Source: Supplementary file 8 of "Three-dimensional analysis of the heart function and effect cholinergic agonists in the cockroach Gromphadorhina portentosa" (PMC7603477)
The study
The authors combine video with a movement transducer to study the beating heart and its intracardiac valves in semi-isolated preparations of the Madagascar hissing cockroach, and test cholinergic drugs on them.

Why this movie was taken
The file has no descriptive caption; its content matches the paper's fluorescein experiment, so the following is inferred from that experiment. A dissected cockroach is seen from the ventral side, anterior to the left. Fluorescein, a flow marker, was applied at the anterior part of the dorsal vessel, which consists of an anterior aorta and an abdominal heart. Under black light (365 nm) fluorescein appears green; the rest of the preparation appears blue. No drug treatment is mentioned for this experiment. Coloured arrows and thin orange lines are overlays, not part of the specimen, and no key is given for this file. Frame interval and scale are not stated.

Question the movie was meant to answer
Where does fluorescein applied at the anterior end go, if anywhere, relative to the dorsal vessel over time?

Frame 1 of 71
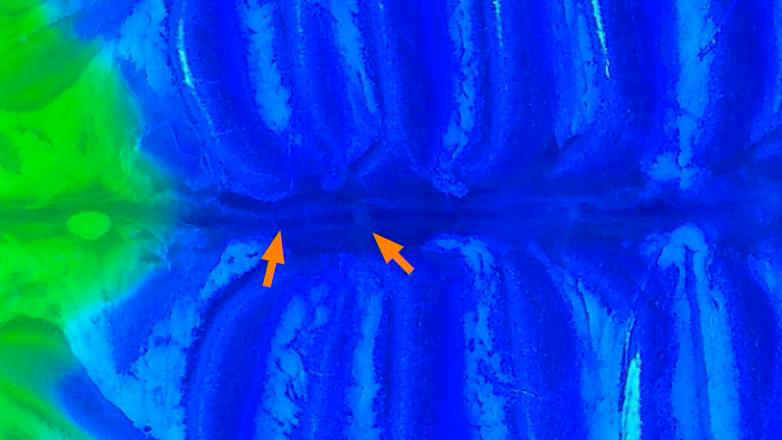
The dorsal vessel is the cockroach's circulatory pump, a muscular tube along the dorsal midline, exposed here from below. In insects generally, haemolymph enters the abdominal heart through paired ostia as it relaxes, and contraction waves usually drive it forward through the aorta to the head, from where it returns through the open body cavity. Intracardiac valves between chambers should limit backflow, alary muscles and suspensory tissue hold the heart in place, and cockroaches also have segmental side vessels that can carry haemolymph outward.

Fluorescein applied anteriorly therefore tests the direction of transport. If forward pumping and competent valves dominate, little should travel back inside the heart; entry into the lumen would suggest retrograde flow, whereas dye spreading around the vessel could later be drawn in through ostia.

At this moment fluorescein is still anterior, staining a broad area on both sides of the midline and ending in a diffuse front. The vessel behind it, including the two arrowed sites, shows no clear fluorescein and remains a dark longitudinal band between repeating segmental tissues, probably body-wall muscle and fat body. In a companion recording from the same paper, orange marks show where dye enters the aorta section, so these arrows may do the same; valves or chamber boundaries remain possible. One frame cannot show whether the heart is beating.

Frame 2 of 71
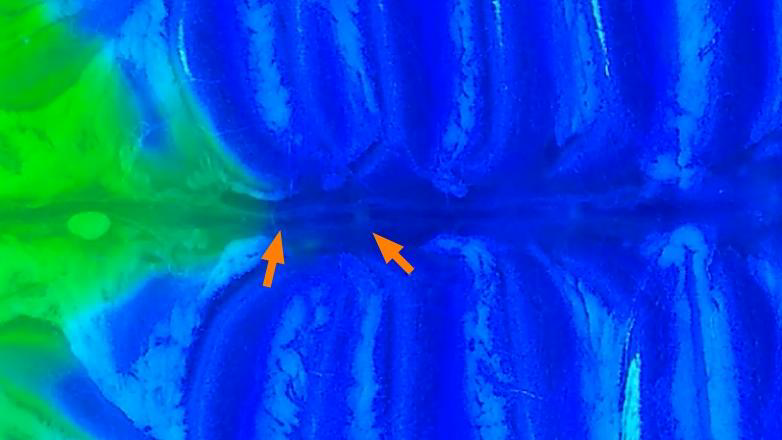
Fluorescein has moved backward, against the heart's usual forward pumping direction, and its front now reaches almost to the first arrow. It advanced along the midline and across the flanking tissue on both sides together, with the vessel still darker than its surroundings. A jet inside the lumen should instead have run ahead as a narrow streak, so most of this dye is probably spreading in the fluid over and around the vessel, perhaps carried by bulk flow or stirred by body and heart movements. Some retrograde entry into the lumen cannot be excluded.

On one flank the front follows the curved edge of a segmental tissue band, suggesting that the body wall's folds channel or hold back the fluid. At the midline the signal drops sharply at a faint transverse line beside the first arrow. This could be a valve or chamber boundary, or simply a tissue ridge. Behind it, the vessel shows no clear fluorescein. Without a frame interval, speed cannot separate diffusion from flow.

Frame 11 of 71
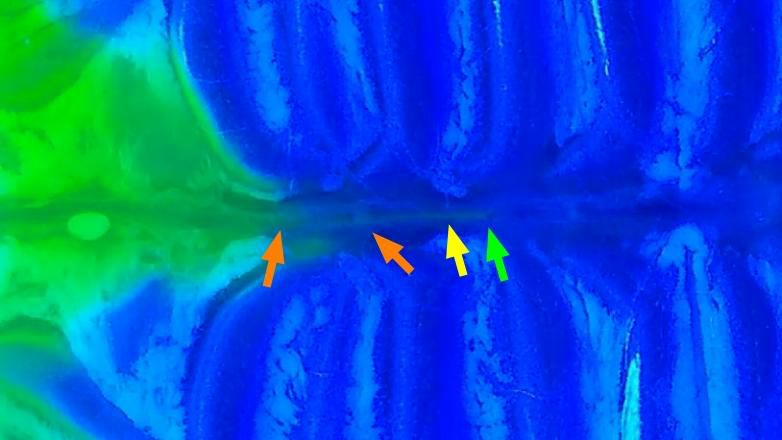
Fluorescein is now travelling backward along the dorsal vessel itself, well ahead of the dye over the body wall. A narrow streak crossed both first arrows, then reached the third and fourth marked sites in turn, advancing in steps and once drawing back slightly before the last advance. The flanking front meanwhile stayed largely held at the curved edge of the segmental tissue, where dye brightened. This is the lead streak I said a luminal jet should produce, so my earlier emphasis on spread around the vessel no longer explains the midline dye.

Retrograde flow inside the dorsal vessel is now the better reading, though the frames do not show whether this stretch is aorta or heart, and the faint line beside the first arrow did not stop it. Any valves along this stretch were probably open or leaky. Backward contraction waves, as in insects with heartbeat reversal, or pressure from applying the dye could drive it, but no contraction wave is resolved here. A fluid-filled groove along the vessel surface remains possible. The new arrows appear as dye arrives, so they probably mark its progress, though they could also mark structures it passes.

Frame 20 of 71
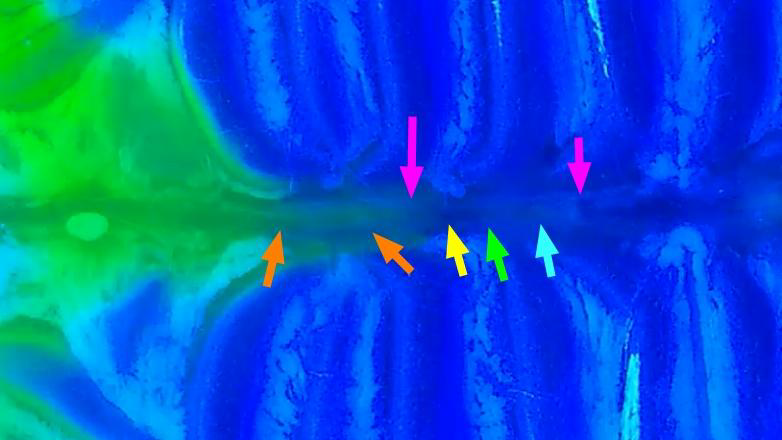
Fluorescein moves backward along the dorsal vessel in pulses rather than as one steady filling. The thin streak first shortened to the third marked site, then shot to the fifth. In the next frame a separate parcel of dye lay further tailward, at the first magenta arrow, with a dark stretch behind it, and one frame later both the parcel and most of the streak were gone. Dye then spread across most of the vessel's width around the first two arrowed sites, brightening and dimming from frame to frame and forming a blunt second front short of the third.

The detached parcel means fluid was carried along the tube faster than dye could fill it, probably by a contraction or a brief pressure pulse. It may have travelled on, thinned to invisibility or been washed forward; the frames do not tell. In the last few frames a faint brightening also appears at the tailward edge of the view, while the midline between stays undyed. That could be dye that passed through too quickly or too dilute to register, or dye that reached the rear by another route. Widening within the vessel's margins favours dye in the lumen over a surface groove, but no valve movement is resolved. The added arrows again appear to track dye fronts.

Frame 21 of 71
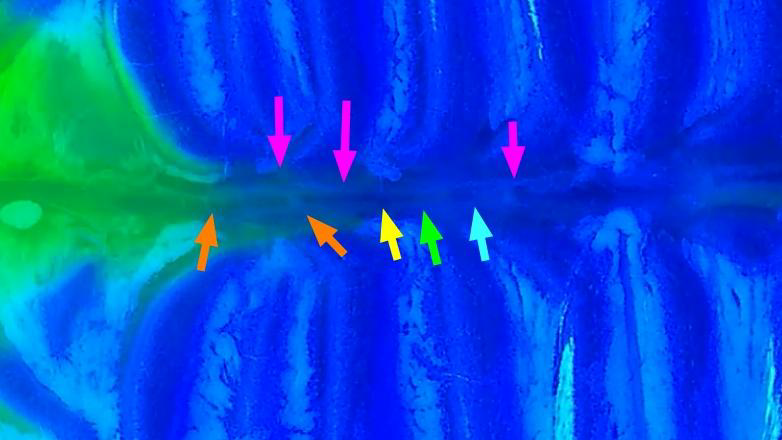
The anterior dorsal vessel is in a dim moment of its pulsing rather than clearly losing its fluorescein. The whole field shifts because the view moved toward the tail; judged against the segmental tissue, the flanking dye front has stayed at its curved edge. Within the vessel, the dye between the first two marked sites is fainter and its blunt front less distinct, while dye in front of the first site stays strong. Similar one-frame dips have just come and gone here, so forward washout is only one possibility; narrowing of the vessel or dilution could look the same. A new arrow sits ahead of the earlier ones, as if marking an edge moving toward the head.

The view now takes in more of the posterior midline, which carries a faint haze. Part of it already lay at the edge of the previous view, where it had brightened above its earlier level, so at least some is probably dye that reached the rear, on top of tissue background. It too is weaker than one frame before, so front and rear dim together. No valve movement is resolved.

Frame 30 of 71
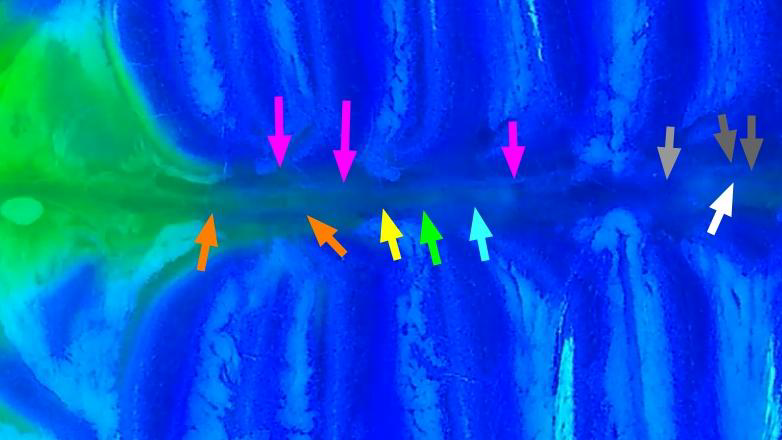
The dorsal vessel brightens with fluorescein at both ends together, and the dye then draws back. Behind the last segmental tissue pair, a streak brightened and reached toward the head until its diffuse edge met the light grey arrow; that edge then retreated to about the white arrow, leaving a weaker patch in the midline. In the same frames anterior dye reached past the second orange arrow toward the cyan one, faded, and has now begun to return. Because the posterior signal moves, it is dye and not only tissue background. It may have come from the earlier backward streak, although uptake through ostia from outside is possible.

A forward contraction followed by relaxation and leaky backflow would explain the posterior to-and-fro. The shared timing of the two ends also fits a vessel that fills and empties along its length, showing a thicker layer of dye when wide. No wall movement is resolved. The stretch between the two dye masses stays dark, perhaps because opposing flows or a closed valve separate them. The flanking front barely moved, but segmental tissue beside the vessel, level with the second orange arrow, begins to take up a trace of dye on one side.

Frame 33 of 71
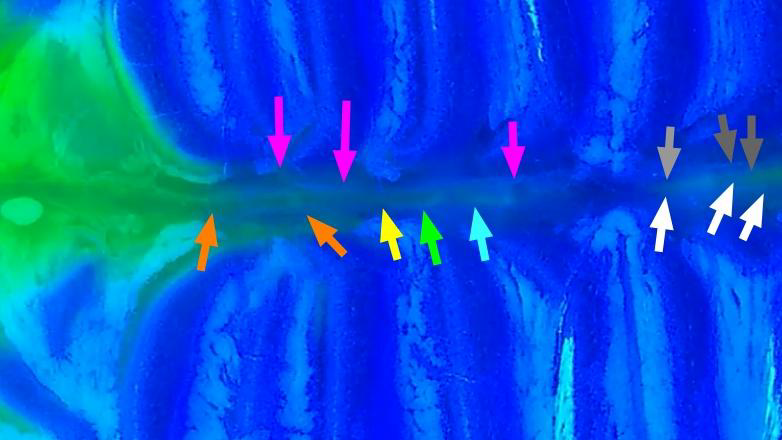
The posterior heart has pushed fluorescein toward the head a second time, after the dye first drew back further. The posterior patch weakened and its edge withdrew behind the first white arrow. Then, within a single frame step, a brighter, narrower streak reached forward to the light grey arrow, about where the earlier advance ended. This repetition makes pulsatile flow with leaky backflow more likely than the simple dilution I considered last time, though two cycles do not establish a heartbeat rhythm.

The anterior dye also faded, then returned as a streak past the cyan arrow toward the third magenta one. Both dye masses therefore extended toward the dark stretch between them at about the same time. Relaxing chambers there may have drawn fluid from both ends, or the vessel may have widened and held a thicker layer of dye; neither wall motion nor valves are resolved. The two masses have not joined, and the flanking dye stayed put.

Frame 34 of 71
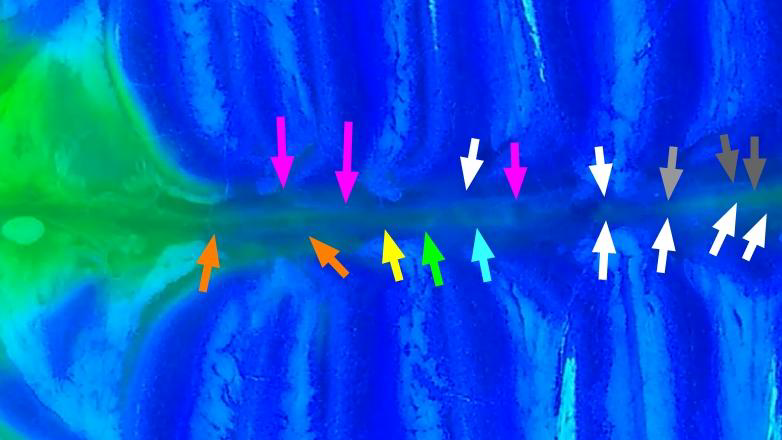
The posterior heart has sent fluorescein across most of the dark gap toward the head. Once the shift of the whole view is allowed for, a faint patch of dye now lies at the new white pair beside the last segmental tissue bands, joined by haze to the bright streak behind the light grey arrow. The midline there has risen to more than twice its undyed level, so this is a real advance of the front, and the remaining undyed strip is about a third as long as it was. The anterior dye and the flanking front stay essentially where they were.

Dye thinning into clear haemolymph as it moves forward would explain why the new patch is so much weaker than the streak behind it. The light grey arrow therefore does not mark a complete barrier, because dye has passed it. A narrow dark strip still separates the two masses, ahead of the white pair. A further new white arrow lies near the cyan one, where anterior dye was already present, so that signal cannot be assigned to posterior dye. No withdrawal or valve movement is visible in this step.

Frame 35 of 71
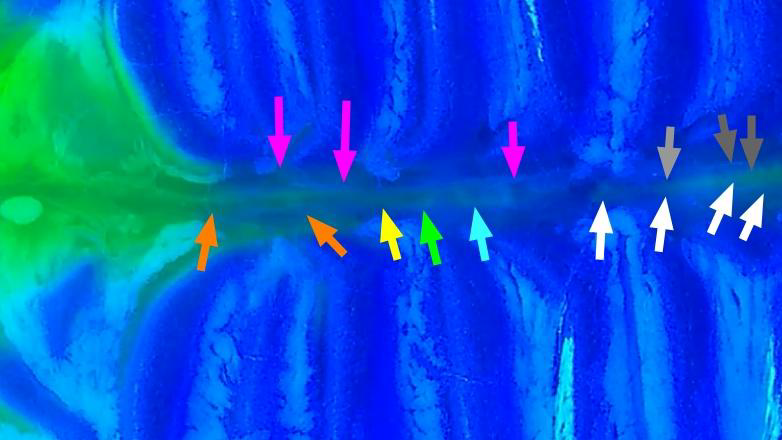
The dorsal vessel shows no measurable new transport of fluorescein in this step; apart from the shift of the whole view and the arrows, the frame nearly repeats the last one. The anterior dye still reaches past the cyan arrow toward the third magenta one. The posterior dye remains brightest at the rear, weakens near the light grey arrow, and continues as a faint haze to the remaining anterior white arrow. The flanking front stays at the curved edge of the segmental tissue.

The forward advance into the gap has therefore lasted for more than one frame instead of flickering and vanishing. Only a short strip ahead of that arrow is still undyed. Two of the white arrows have been removed without a matching loss of dye, so arrow changes alone are no guide to flow. The heart may be between pulses, or little time may separate these frames; neither wall nor valve movement is resolved.

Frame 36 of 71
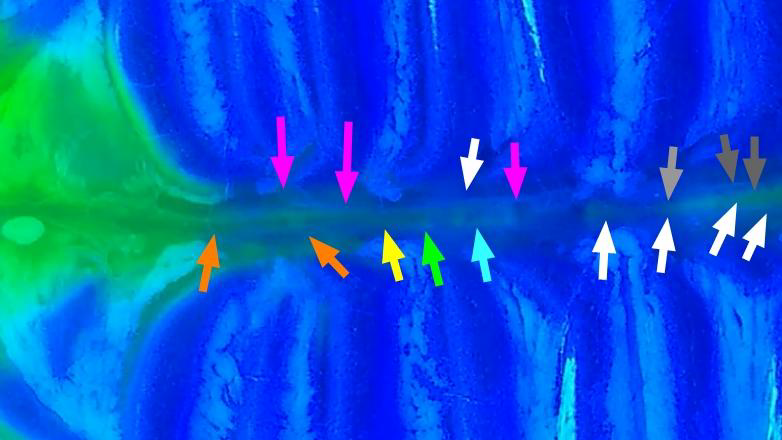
The posterior heart's leading edge of fluorescein creeps slightly further toward the head. Once the shift of the whole view is allowed for, the faint patch at the white arrow beside the last segmental bands now extends a little in front of it and is brighter at its leading edge, while the streak behind the light grey arrow is as strong as before. The undyed strip between the two dye masses shortens again but does not close. The anterior dye between the first two orange arrows shows no change that stands out from background variation, and the flanking front has not moved.

A slow forward creep while the rear stays bright suggests continuing pressure or mixing after the pulse, not a new pulse. The white arrow near the cyan one has returned. If the white arrows follow forward-moving posterior dye, it would mean that dye has crossed the gap, but no continuous path is visible and anterior dye was already there. The remaining strip could carry flow too dilute to see, so its darkness alone does not show that a valve is closed.

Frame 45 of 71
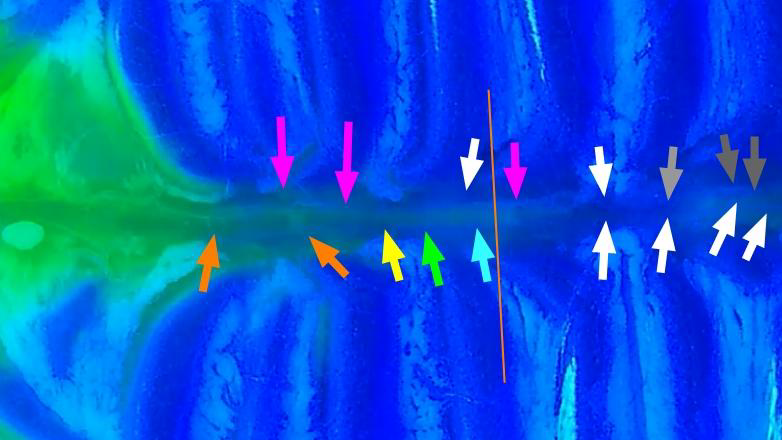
The dorsal vessel is still moving fluorescein to and fro. The bright streak behind the light grey arrow withdrew, reached forward again, withdrew, returned once more, and has now faded, leaving that stretch dim. The anterior dye brightened and dimmed in the same frames. This shared timing fits a vessel that fills and empties along its length, or pulses of forward flow with leaky backflow; no valve movement is resolved.

The haze that had reached the paired white arrows from behind is gone again. From the front, however, dye spread past the new thin line to the white pair during the bright phase, and in the present dim frame it still extends beyond that line before fading. The dark stretch therefore lies further tailward, around the white pair and the light grey arrow, which weakens the idea of a closed valve at one fixed site. The line may mark a meeting place of flows or a chamber boundary.

The flanking front has not moved, but transport is no longer only along the vessel: one segmental band beside the second orange arrow has become clearly dyed and the dye has spread outward along it. That could be outflow through a segmental vessel, or dye seeping along the groove between tissue bands.

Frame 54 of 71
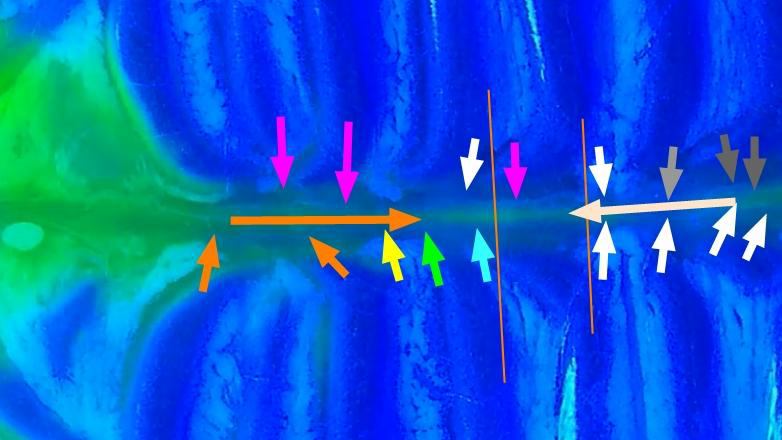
The dorsal vessel now carries fluorescein along the whole stretch between front and rear. The posterior heart, dim at the start, brightened in three pulses, and the anterior dye brightened with each. During the first pulse dye filled the dark gap on both sides of the first white pair, and much of it stayed there when the posterior streak next faded. The two masses have therefore joined as a continuous, though uneven, dyed column. The steps in brightness near the first white pair and the light grey arrow remain, but neither thin line is a lasting barrier.

The long arrows suggest the authors read opposing flows, tailward from the front and headward from the rear. Converging fluid needs room or an outlet. The shared timing suggests chambers that widen and draw fluid in together, although no valve movement is visible. An outlet is also possible: the segmental bands beside the second orange arrow brighten strongly on one flank and slightly on the other, with dye spreading outward along them, while tissue between stays largely unstained. They could be segmental vessels or fluid-filled grooves. The anterior flanking front itself remains still.

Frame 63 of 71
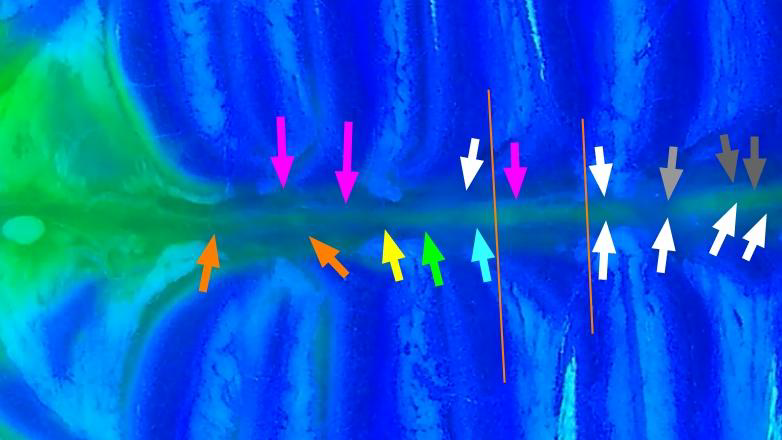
The dorsal vessel fills and fades twice more, front and rear together. The posterior streak faded, brightened up to the light grey arrow, faded again, then returned and still holds there, slightly dimmer; long arrows reappear briefly in bright frames. With the pale arrow gone, the gap tailward of the first white pair is visible, and it is dyed: even when the rest fades it stays well above its undyed level, so the two masses form one column with a weaker stretch in it.

The anterior dye is strongest near the second line when the posterior streak is bright, and the dyed column ahead of the first white pair is also wider then. This favours the vessel widening and narrowing along its length, with relaxing chambers drawing fluid in, although brighter dye can look wider. The sharp step in brightness at the light grey arrow keeps its place through every cycle. It could be a valve or chamber boundary, or overlying tissue that dims the dye, but it is not a tight seal because dye lies on both sides.

The dyed segmental bands beside the vessel brighten slightly further, while the flanking front has not moved. Valve movement is not resolved.

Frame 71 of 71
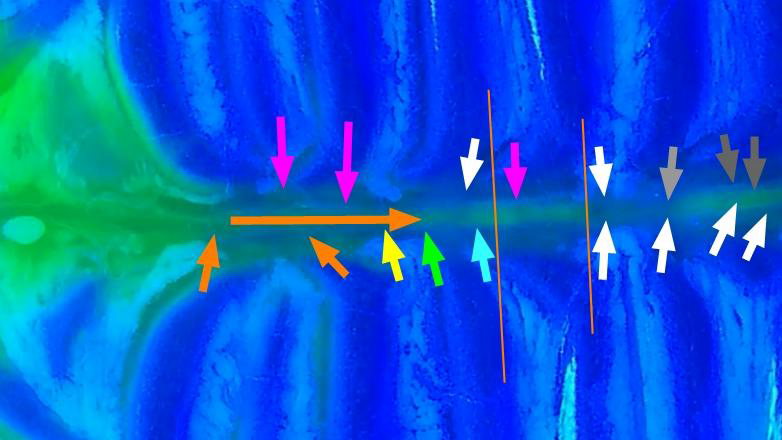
The dorsal vessel keeps pulsing to the end. The posterior streak brightened, dropped sharply, recovered, brightened again, dropped once more, and is now recovering. The anterior dye reaching past both thin lines brightened in the same bright frames, and the dyed column there became wider. Pulses have come at uneven intervals of a few frames, but without a known frame interval no heart rate can be read from them.

The stretch ahead of the light grey arrow stays dyed throughout, weaker than either side, so the front and rear masses remain joined. The new long arrow points tailward, suggesting the authors read backward flow from the front; midline dye between the first two orange arrows rose slightly before the arrow covered part of it. The dyed segmental bands beside the vessel keep their signal.

Across the movie, dye applied in front travels tailward along the vessel, dye at the rear brightens in step with it, and dye spreads outward along segmental bands. The still flanking front supports a vessel route. Retrograde flow through open or leaky valves is probable. The change in column width hints at wall movement, but no valve movement is resolved.

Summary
In insects generally, the abdominal heart takes in haemolymph through ostia and usually pumps it forward through the aorta, with valves limiting backflow. Here, fluorescein reported much flow the other way. Frame numbers are the only clock.

At frame 1 the dye lay anteriorly, and the vessel behind it looked clear. By frame 11 a narrow streak had run tailward along the vessel, ahead of the dye over the body wall. At frame 15 a separate parcel lay still further tailward, and by frame 20 dye filled most of the vessel's width further forward while a haze appeared at the rear.

From about frame 24 to the end, front and rear of the vessel brightened and dimmed together. Posterior dye reached into the gap at frame 34, that haze withdrew, and from frame 46 the gap stayed dyed, so the two masses formed one uneven column. From about frame 29 dye also spread outward along segmental bands beside the vessel. Filling and emptying of the vessel with leaky or open valves would explain the pulses. The dyed column was about 15% wider in bright frames, but valve motion was not resolved.

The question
The movie answers this partly. Fluorescein applied at the front moves tailward along the dorsal vessel: compare frames 1, 11, 15 and 20, then 45, 54 and 71. The anterior flanking dye stays largely at the curved segmental edge after frame 11, which favours a route within the vessel, though a groove on its surface is not excluded. A companion recording from the same paper also shows dye extending tailward along the vessel. Dye appears in the posterior heart from about frame 18 and moves headward past the light grey arrow at frames 33 to 36, so transport is not simply one-way. How that dye arrived was not seen continuously; ostial uptake is possible. Flow speed, valve state and normal function in the intact animal remain unanswered.

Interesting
Segmental bands beside the second orange arrow become dyed, strongly on one flank and weakly on the other, with the dye spreading outward (compare frames 21, 45, 54 and 71). Outflow through segmental vessels would give converging flow an outlet, but seepage along tissue grooves is possible. Confidence in the dye spread is high, in a vessel low to moderate. Injecting dye directly into the lumen, then sectioning, would test it.

Front and rear brighten together through to frame 68 (frames 25, 33, 53, 64 and 68 are bright; 37, 45, 65 and 69 dim). Relaxing chambers may draw fluid from both ends, or a widened tube may simply hold thicker dye. Confidence in the shared timing is high, in the cause moderate. Tracking beads while measuring vessel diameter would separate flow from optical thickness.

A step in brightness stays near the light grey arrow (frames 33, 53 and 63), although dye passes it. A leaky valve, a chamber boundary or overlying tissue could cause it. Confidence in the place is moderate, in a valve low. High-speed imaging of the walls, followed by anatomy at that site, would test this.

